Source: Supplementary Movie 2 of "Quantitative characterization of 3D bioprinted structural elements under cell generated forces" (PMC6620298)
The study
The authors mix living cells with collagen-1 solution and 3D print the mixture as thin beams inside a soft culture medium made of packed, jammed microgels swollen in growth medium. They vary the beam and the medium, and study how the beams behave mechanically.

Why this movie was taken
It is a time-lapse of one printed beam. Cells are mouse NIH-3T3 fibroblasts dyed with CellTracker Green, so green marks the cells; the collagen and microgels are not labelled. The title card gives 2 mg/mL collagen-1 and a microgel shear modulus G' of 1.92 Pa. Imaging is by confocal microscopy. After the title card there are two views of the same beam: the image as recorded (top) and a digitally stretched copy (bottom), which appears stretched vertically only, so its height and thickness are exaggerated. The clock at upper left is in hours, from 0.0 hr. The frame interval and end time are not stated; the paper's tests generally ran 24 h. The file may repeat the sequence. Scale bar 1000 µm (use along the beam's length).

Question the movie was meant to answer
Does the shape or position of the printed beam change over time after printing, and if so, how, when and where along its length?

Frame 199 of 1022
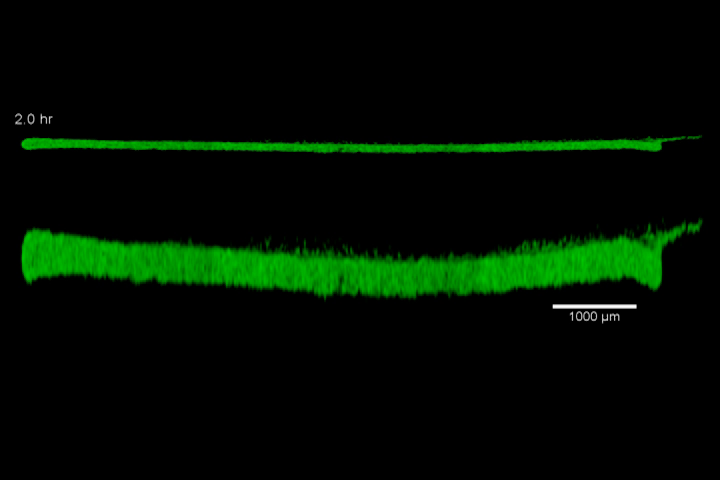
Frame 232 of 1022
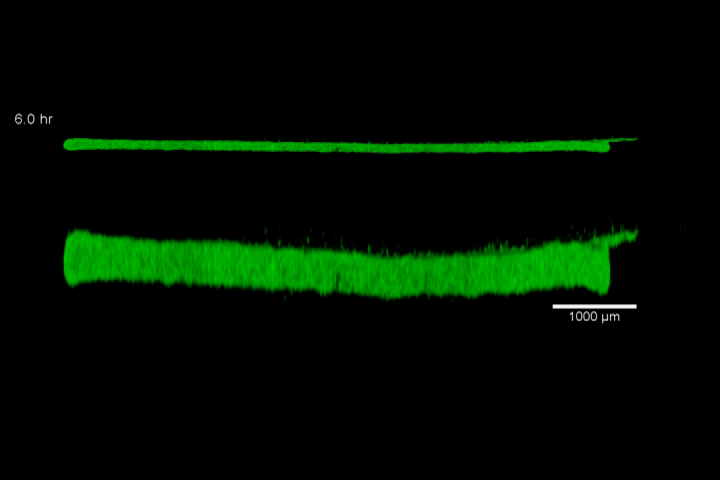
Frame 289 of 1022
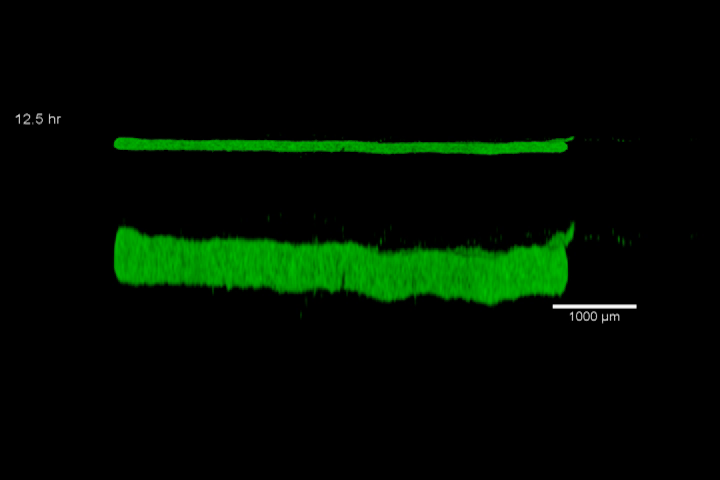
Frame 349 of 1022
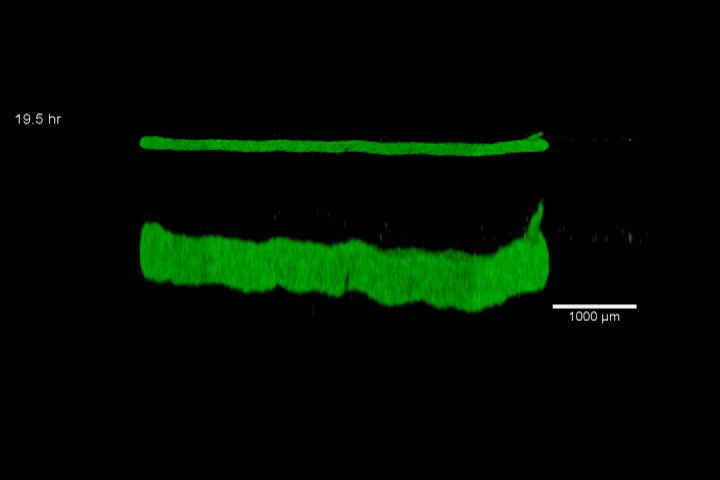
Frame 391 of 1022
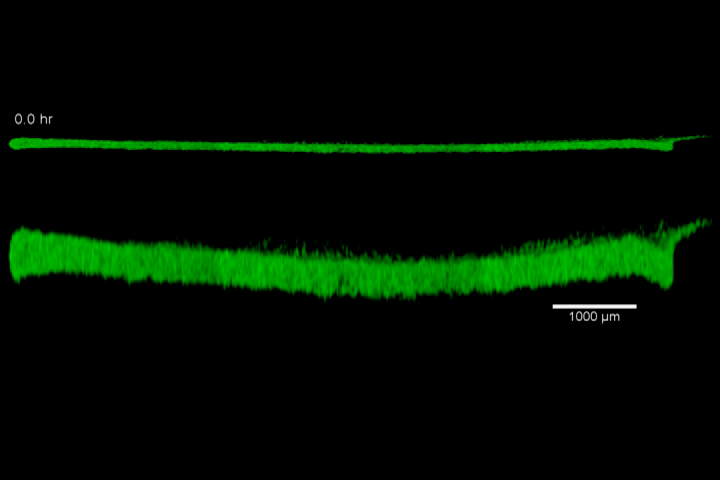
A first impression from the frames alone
Early straightening, then waves: the beam may first be under net tension, so simple compressive buckling does not obviously explain the bends. Seen: the initial dip flattens by about a third while the body shortens about 16% (to 5.5 hr); low points appear from about 7.5-8.5 hr. Established: axial compression amplifies an initial bow, whereas tension straightens it. Inference: if fibroblasts shorten the beam and the microgels resist, the medium pulls the beam outward and the net force across its section should be tensile, even though collagen between cells is locally squeezed. This fits the straightening and questions my earlier wording that grip by the medium loads the beam in compression. Later waves may need another source: uneven pull across the section, compressed medium folding with the beam, recoil of the medium, or stiffening collagen that stores compression. Bending out of plane could mimic straightening.

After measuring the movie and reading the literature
Curved printed beam flattens before it becomes wavy
In one movie, a slightly bowed strand of fibroblasts and collagen lost about a third of its bow in five and a half hours before waves grew; shortening along its own curved track could account for roughly half to four fifths of that loss, and the cause of the rest, including whether the strand is pulled taut, is untested.

What cannot be tested comes first: the medium is unlabelled, the view is a projection and nothing was cut, so the sign of the load in this beam is unknown. There is one beam with a bow large enough to follow.

In that beam the observation is right. It starts with a shallow dip of about 55 um over 8 mm. By 5.5 h it has shortened 16% and the dip is 0.66 of its starting depth; by 14 h about 0.30. Both views and both edges show it, as do four thresholds. Short waves stay at their starting level through 7 h, are larger by 8 h and more than double by the end.

The reading is less secure. A strand that shortens inside its own curved channel loses bow without any sideways pull, because a shorter piece of arc is shallower. Cutting the 0 h centreline to each later span, with nothing fitted, predicts 0.72 at 5.5 h. Over four end windows and four thresholds this explains 52-80% of the loss at 5.5 h, but only 29-51% at 2 h and 50-72% at 14 h. Mid-beam also rises about 6 um by 5.5 h where geometry predicts none, and later the left end lags the track while the right overshoots it. A real excess therefore remains. Uneven thickening may add to it, but the excess persists in the bright core.

Tension is one candidate for the excess. With the paper's values I estimate up to 28 Pa of it, yet on so shallow a curve that moves the beam elastically by about 1 um or less (inferred; slow creep is not included). Early settling after printing is another candidate.

Other movies count against a general rule: 0 of 2 beams flattened comparably. Movie 4 shortened 14% and bowed slightly more, which contradicts both simple tension and track-following, although its bow is below one native pixel by mean at the start. The Movie 3 beam kept 87-96% of its profile through 8 h and then parted.

The statics argument stands apart from the pixels: the paper says microgels resist contraction, while its buckling equation uses a force that compresses the beam. The paper shows start and end shapes and fits long weak bends out; all seven main figures were opened and none plots this flattening. The nearest other paper opened, PMC6018151, reports shrinkage before buckling in free contractile sheets. What is left as new is the flattening time course in one beam, with an unexplained remainder.

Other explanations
1. Net tension pulls the bow straight (first reader): about 15% as main cause. For: the extra straightening survives in the bright core, is proportionally largest in the first 2 h, and an estimate from paper values (yield stress 0.25 Pa, G' 1.92 Pa, E 21 Pa) allows up to about 28 Pa of tension, above the 3.6 Pa buckling stress. Against: on so shallow a curve this gives only about 0.1-1.1 um of elastic sideways shift, and its lateral load is roughly 140 times below a rough lateral yield resistance (my estimate, ignores creep). The Movie 3 beam, which later parts, barely straightened beforehand; Movie 4 bowed more.
2. Uneven thickening or loss of loose upper-edge cells: about 30% as a contributor, under 5% alone. For: at mid-beam the top edge rises 3-5 stretched px by 5.5 h while the bottom edge moves -2.4 to +2.6. Against: excess remains at the 90% core threshold, so I lowered this.
3. Early settling of gel or medium just after printing: about 10%. It would fit the fast first 2 h; no cell-free time-lapse was available to test it.
4. Rotation out of plane: about 8%. Needs about 49 degrees of turn (arithmetic); a projection cannot exclude it.
5. Display, drift or splice artefact: under 3%. Two views agree and the bow is chord-referenced.
6. Later waves: ordinary cell-driven buckling, about 65%. The paper's formula gives 560-760 um, low-point gaps here are 370-980 um: loose agreement. Uneven contraction across the section is untested.

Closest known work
PMC6620298 (source, opened): same beam, shortening and later waves; microgels resist contraction. Left as new: a bow time course showing flattening before waves, and the part of it beyond geometry.
PMC6018151 (opened by passages; nearest other paper): free contractile actomyosin sheets shrink, then buckle without external load through self-made density gradients. Same: contraction before buckling. Different: no embedding medium, no initial bow described in the passages read.
PMC6308197 (abstract opening only): rod microtissues shrinking in non-adherent moulds; no bow mentioned there.
Seven searches found no report of a printed bow flattening before buckling; they cover titles and abstracts only.

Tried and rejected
Rigid drift as cause (bow is chord-referenced, both ends retract). Fringe cells as the whole explanation of the excess: a core-only centreline (90% threshold) still loses bow faster than the track predicts. Growth of printed short-wave imperfections: initial-to-final correlation -0.32, no support. My first version called most of the early straightening geometry; at 2 h it is less than half by nearly every measure, so that was narrowed. First Movie 3 time-point detection found three changes and was discarded, replaced by fixed sampling. The upper-view crop in a check cut the beam and was redone in a check. Not possible here: medium displacement (microgels unlabelled), 3D centreline, cutting, cell-free time-lapse.

